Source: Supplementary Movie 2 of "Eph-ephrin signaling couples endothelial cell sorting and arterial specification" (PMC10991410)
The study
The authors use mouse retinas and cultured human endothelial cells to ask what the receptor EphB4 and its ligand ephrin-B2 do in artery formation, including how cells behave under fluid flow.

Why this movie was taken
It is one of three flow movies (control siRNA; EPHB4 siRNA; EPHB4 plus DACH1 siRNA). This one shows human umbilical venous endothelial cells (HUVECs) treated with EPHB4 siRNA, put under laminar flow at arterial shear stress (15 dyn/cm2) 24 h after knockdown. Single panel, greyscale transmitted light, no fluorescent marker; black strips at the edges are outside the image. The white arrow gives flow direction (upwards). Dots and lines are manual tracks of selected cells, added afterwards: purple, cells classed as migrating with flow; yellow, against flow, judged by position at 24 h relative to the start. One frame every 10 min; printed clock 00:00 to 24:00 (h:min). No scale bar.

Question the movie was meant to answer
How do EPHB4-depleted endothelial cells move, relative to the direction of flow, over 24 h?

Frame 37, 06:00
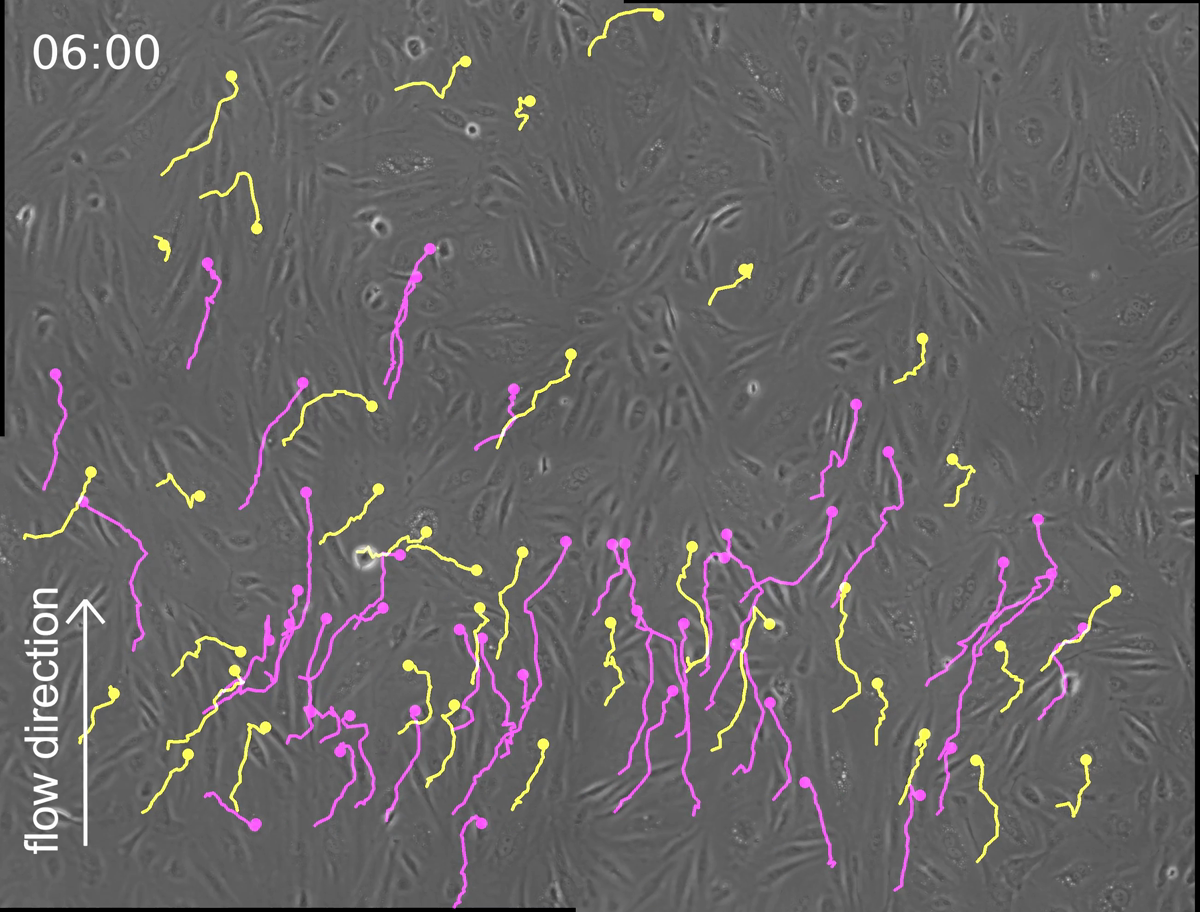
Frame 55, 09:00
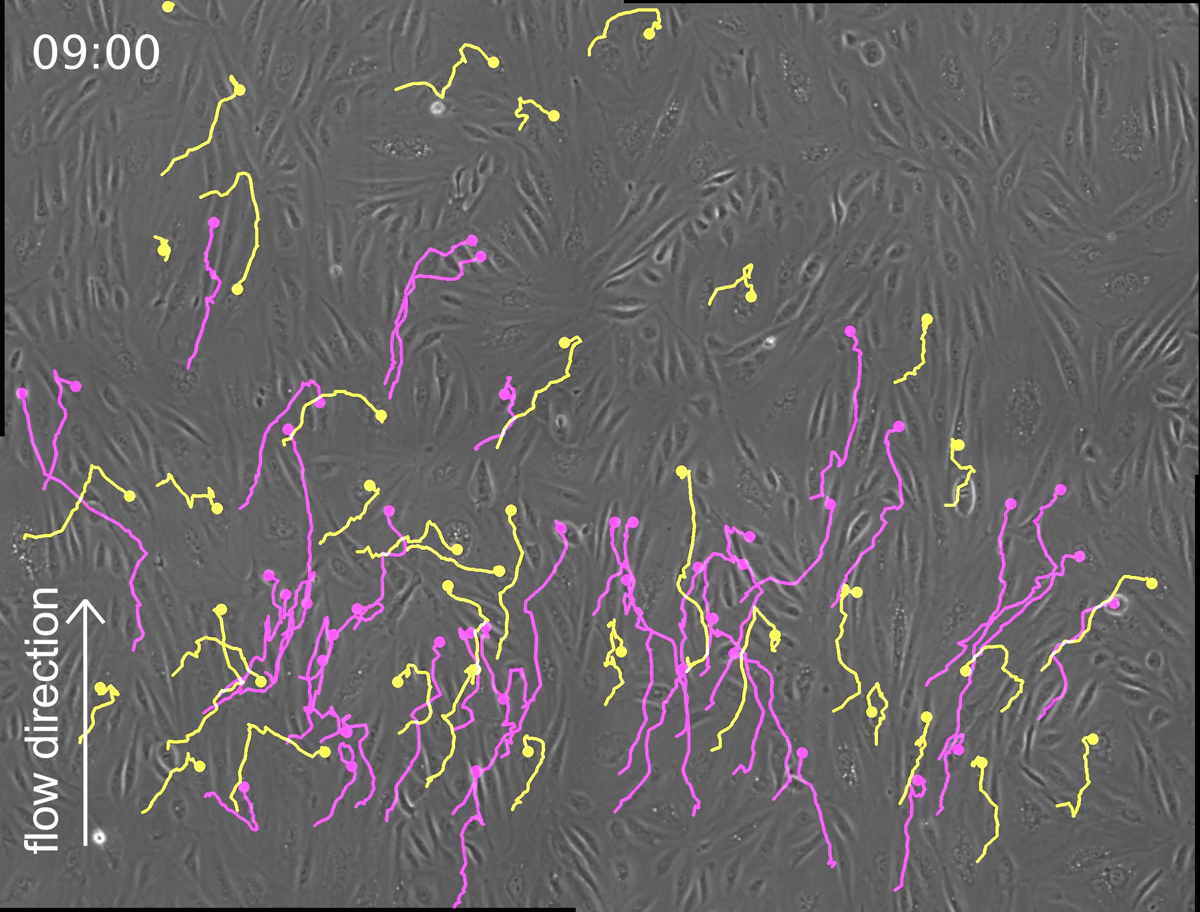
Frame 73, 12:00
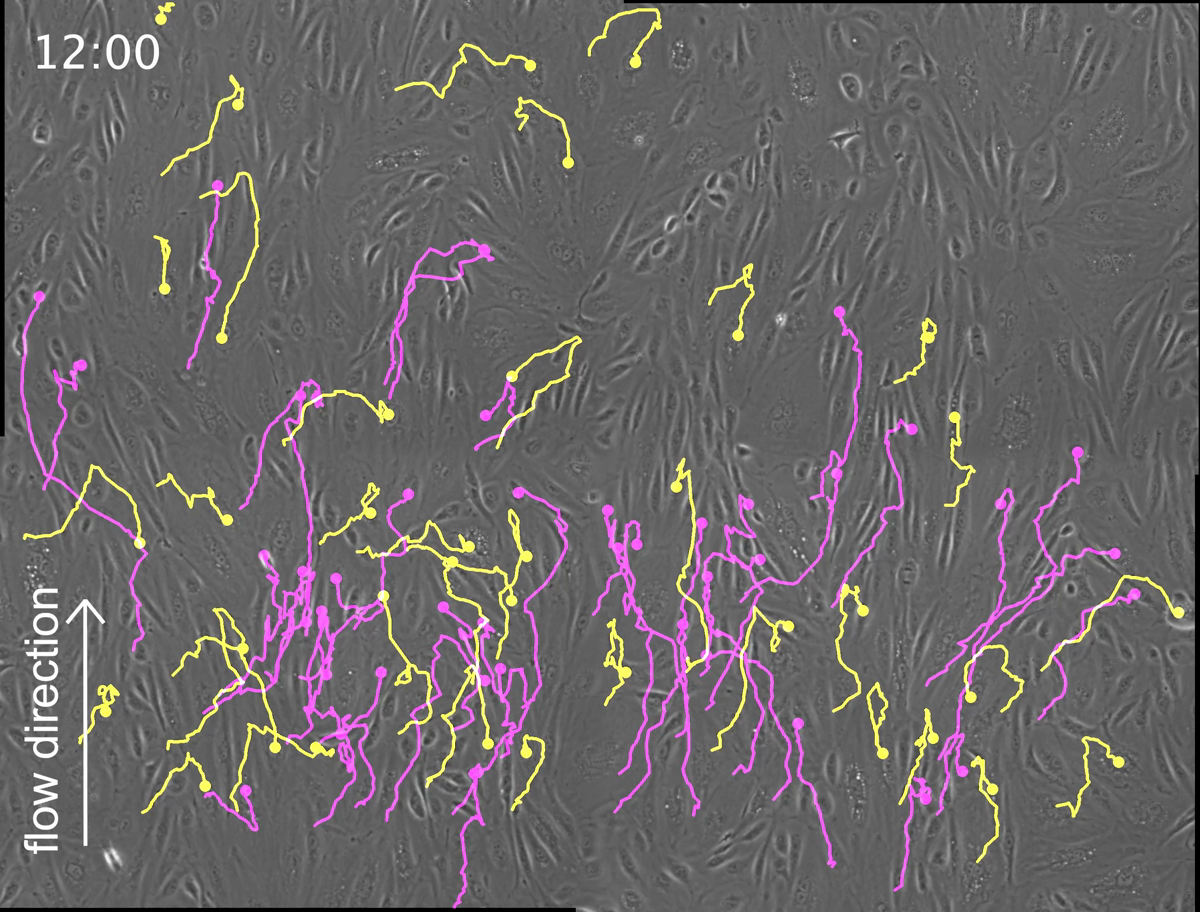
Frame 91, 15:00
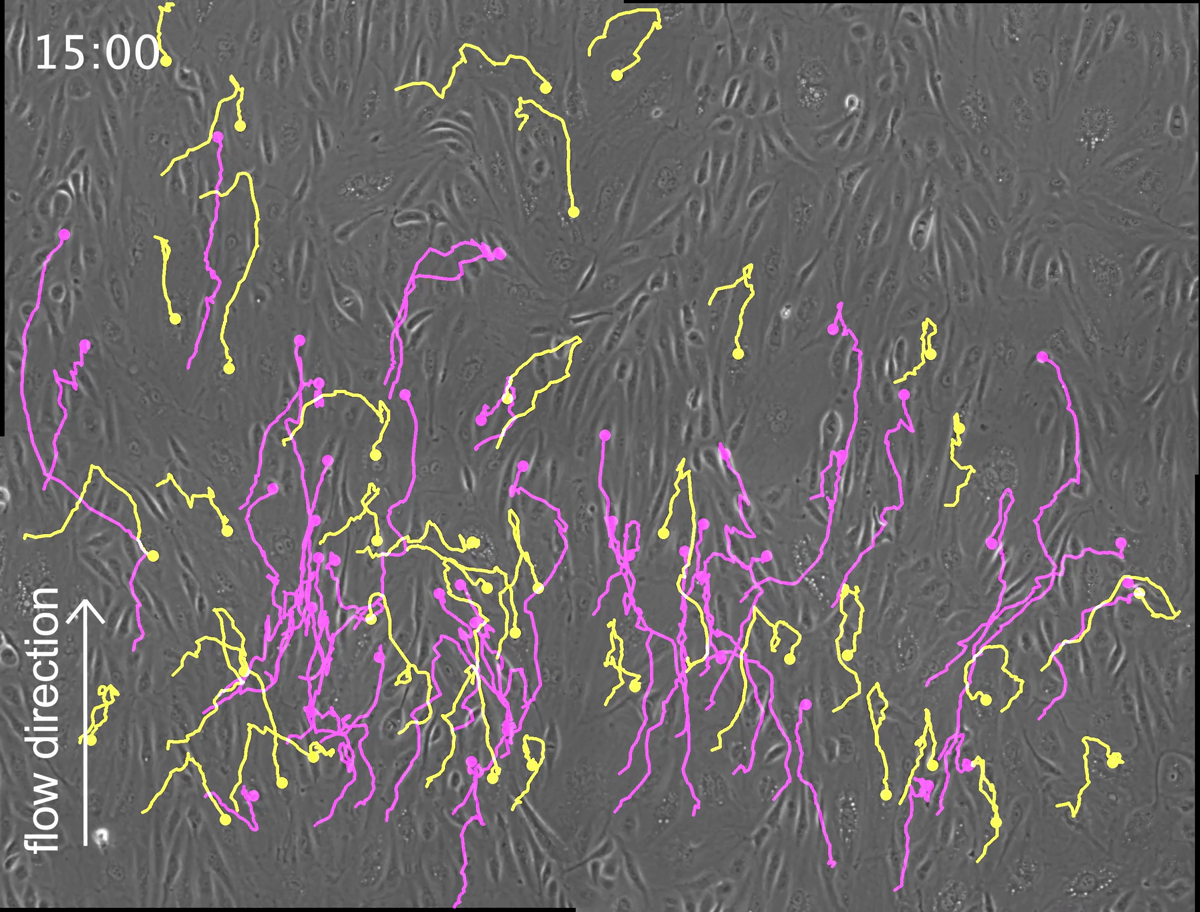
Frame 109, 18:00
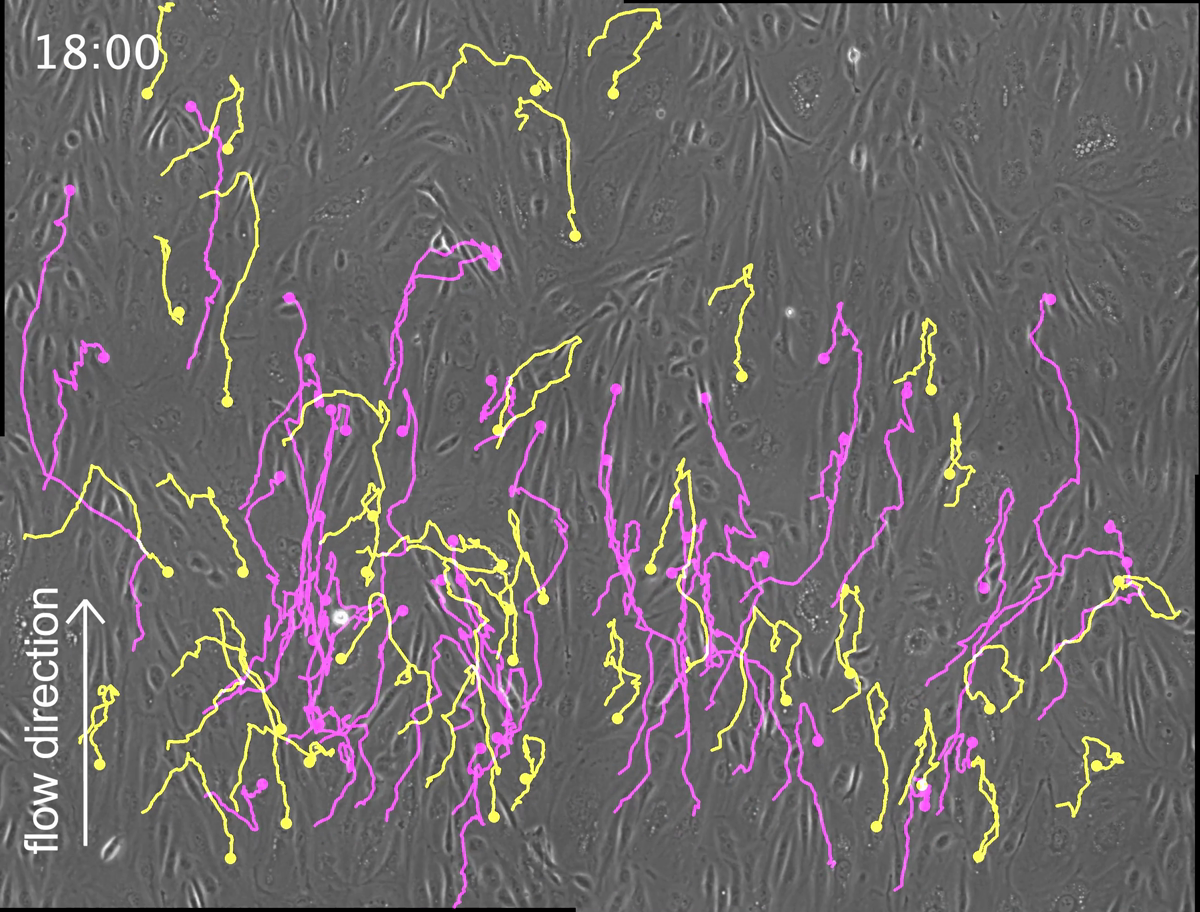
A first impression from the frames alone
Cells turn upstream in two ways: sharp reversal or wide arc. Seen: some against-flow tracks end the downstream run at a sharp cusp and come back close to their outgoing path, for example the long run that peaks near 07:30-08:50. Others keep moving and trace a broad inverted U, passing through a cross-flow heading. Inference: a cusp suggests the front and rear swap within a cell already aligned to flow, while an arc suggests an existing front is steered. These would need different machinery, and EphB4 might affect only one of them.

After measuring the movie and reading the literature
Upstream turns form a continuum, not two modes
Blood-vessel cells turning against flow make anything from a hairpin to a wide arc, with no detectable gap between the two, and in the EPHB4-depleted movie turns tend to be narrower where the surrounding layer is already lined up with the flow.

Venous endothelial cells put under arterial flow first drift downstream; some then turn and travel upstream. The first reader saw two kinds of turn in EPHB4-depleted cells, a sharp cusp and a broad arc, and proposed two polarity mechanisms. The mechanism cannot be tested here: there is no polarity marker and the tracking dots hide the cells.

The shapes can be tested. I recovered the authors' yellow tracks and measured each path's sideways span around its furthest downstream point. Both extremes exist: of 29 siEPHB4 turns, 7 are narrow (<=16 px), 12 broad (>30 px) and 10 lie between. One distribution fits better than two, in siEPHB4 (n=29) and in all movies (n=49), at three depths. Classes fourfold apart would usually have been found; classes threefold apart often would not. Broad arcs do not keep moving: narrow, middle and wide thirds slow to 0.33, 0.43 and 0.34 of flanking speed. Controls (n=11) and double knockdowns (n=9) span a similar range; no difference was found, with little power to find one.

What tracks turn width, in part, is the local order of the layer. Turns are narrower where the texture around the apex is aligned with flow (rho -0.53, n=49), also after adjusting for time and after excluding the central region, and hardly at all when alignment is taken at another cell in the same frame. Evidence against this matters. The double knockdown shows no link (n=9), control values depend on measuring depth, and in siEPHB4 the link weakens before the apex (-0.37 at entry, -0.34 one hour before), so an arcing cell and its neighbours may themselves create the cross-flow texture. Away from turns, alignment limits sideways motion overall, but not significantly in controls, and one of two measures fails in purple cells. Turns are also not merely ordinary wander: 45% are in the top tenth of same-length windows from the same cell. Guidance by cell axis and neighbours is therefore an inference from an exploratory correlation, one field per condition.

The source paper reports the reversal, its doubling by EPHB4 loss and its need for DACH1, and sorts turns by timing (Fig. 8g). Fig. 8i happens to show a narrow and a wide example, but shape is not analysed there or in Supplementary Fig. 9. Reversal along an imposed axis is known from cells on stripes, and nematic order from flow-exposed endothelium. What is left as new is small: a continuum of turn widths and its correlation with local alignment.

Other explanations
(1) Two mechanisms, front-rear swap versus steering. For: extreme shapes are visible; classes <=3x apart could be missed. Against: no second class in 49 turns, equal slowing. Mechanism untested. About 15%.

(2) Ordinary sideways wander during a slow reversal. For: median turn span is only slightly above same-duration windows of the same cells (20.7 vs 17.1 px, wider in 60% of 47, p=0.02). Against: 45% of turns are in their cell's top tenth, where 10% is expected, and alignment predicts span. About 10% alone.

(3) Time since flow onset. For: siEPHB4 rho -0.51, p=0.005, n=29. Against: other two movies pooled -0.11, n=20; alignment survives adjustment for time. About 5%.

(4) Reverse direction or circularity: turning cells set the local texture. For: weaker links before the apex. Against: entry and 1 h-before values still significant when pooled. About 10%; this would leave the continuum but remove the role of alignment.

(5) Overlay, hand-tracking or stage artefact. Median drift is small but click jitter blurs the narrowest turns, and the dot hides the cell so I could not verify tracking by eye. Under 5%.

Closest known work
Nearest opened: PMC10991410 (source, passages): same cells and reversals, sorted by timing. PMC7153896 (passages): cells on printed stripes stop, depolarise and repolarise back along the stripe; same principle of reversal along an imposed axis, but cancer cells, no flow, no range of turn widths in the passages read. PMC9165505 (passages): flow-exposed endothelium as a nematic, alignment separable from polarity; no turn paths in the passages read. PMC4798962 (passages): HUVEC polarity and migration against flow; no turn geometry in the passages read. Not opened, listing only: PMC8595366 (neutrophil reversal in straight channels), PMC3798183 (endothelial polarity against flow). Left as new: only the measured continuum of endothelial turn widths and its correlation with local alignment. The search covers open titles and abstracts.

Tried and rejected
A greedy nearest-dot tracker lost about 10% of siEPHB4 positions and swapped tracks; replaced. Purple tracks had many identity conflicts; only clean ones were used, as an off-turn check. Difference in turn width between conditions: none found, low power. Arcs preserving speed: no. Clock time as the sole cause: siEPHB4 only. Seeing body rotation versus front-rear swap: dot and line hide the cell. Not done: bimodality within each small movie, adjustment for movie, removal of re-solved tracks.

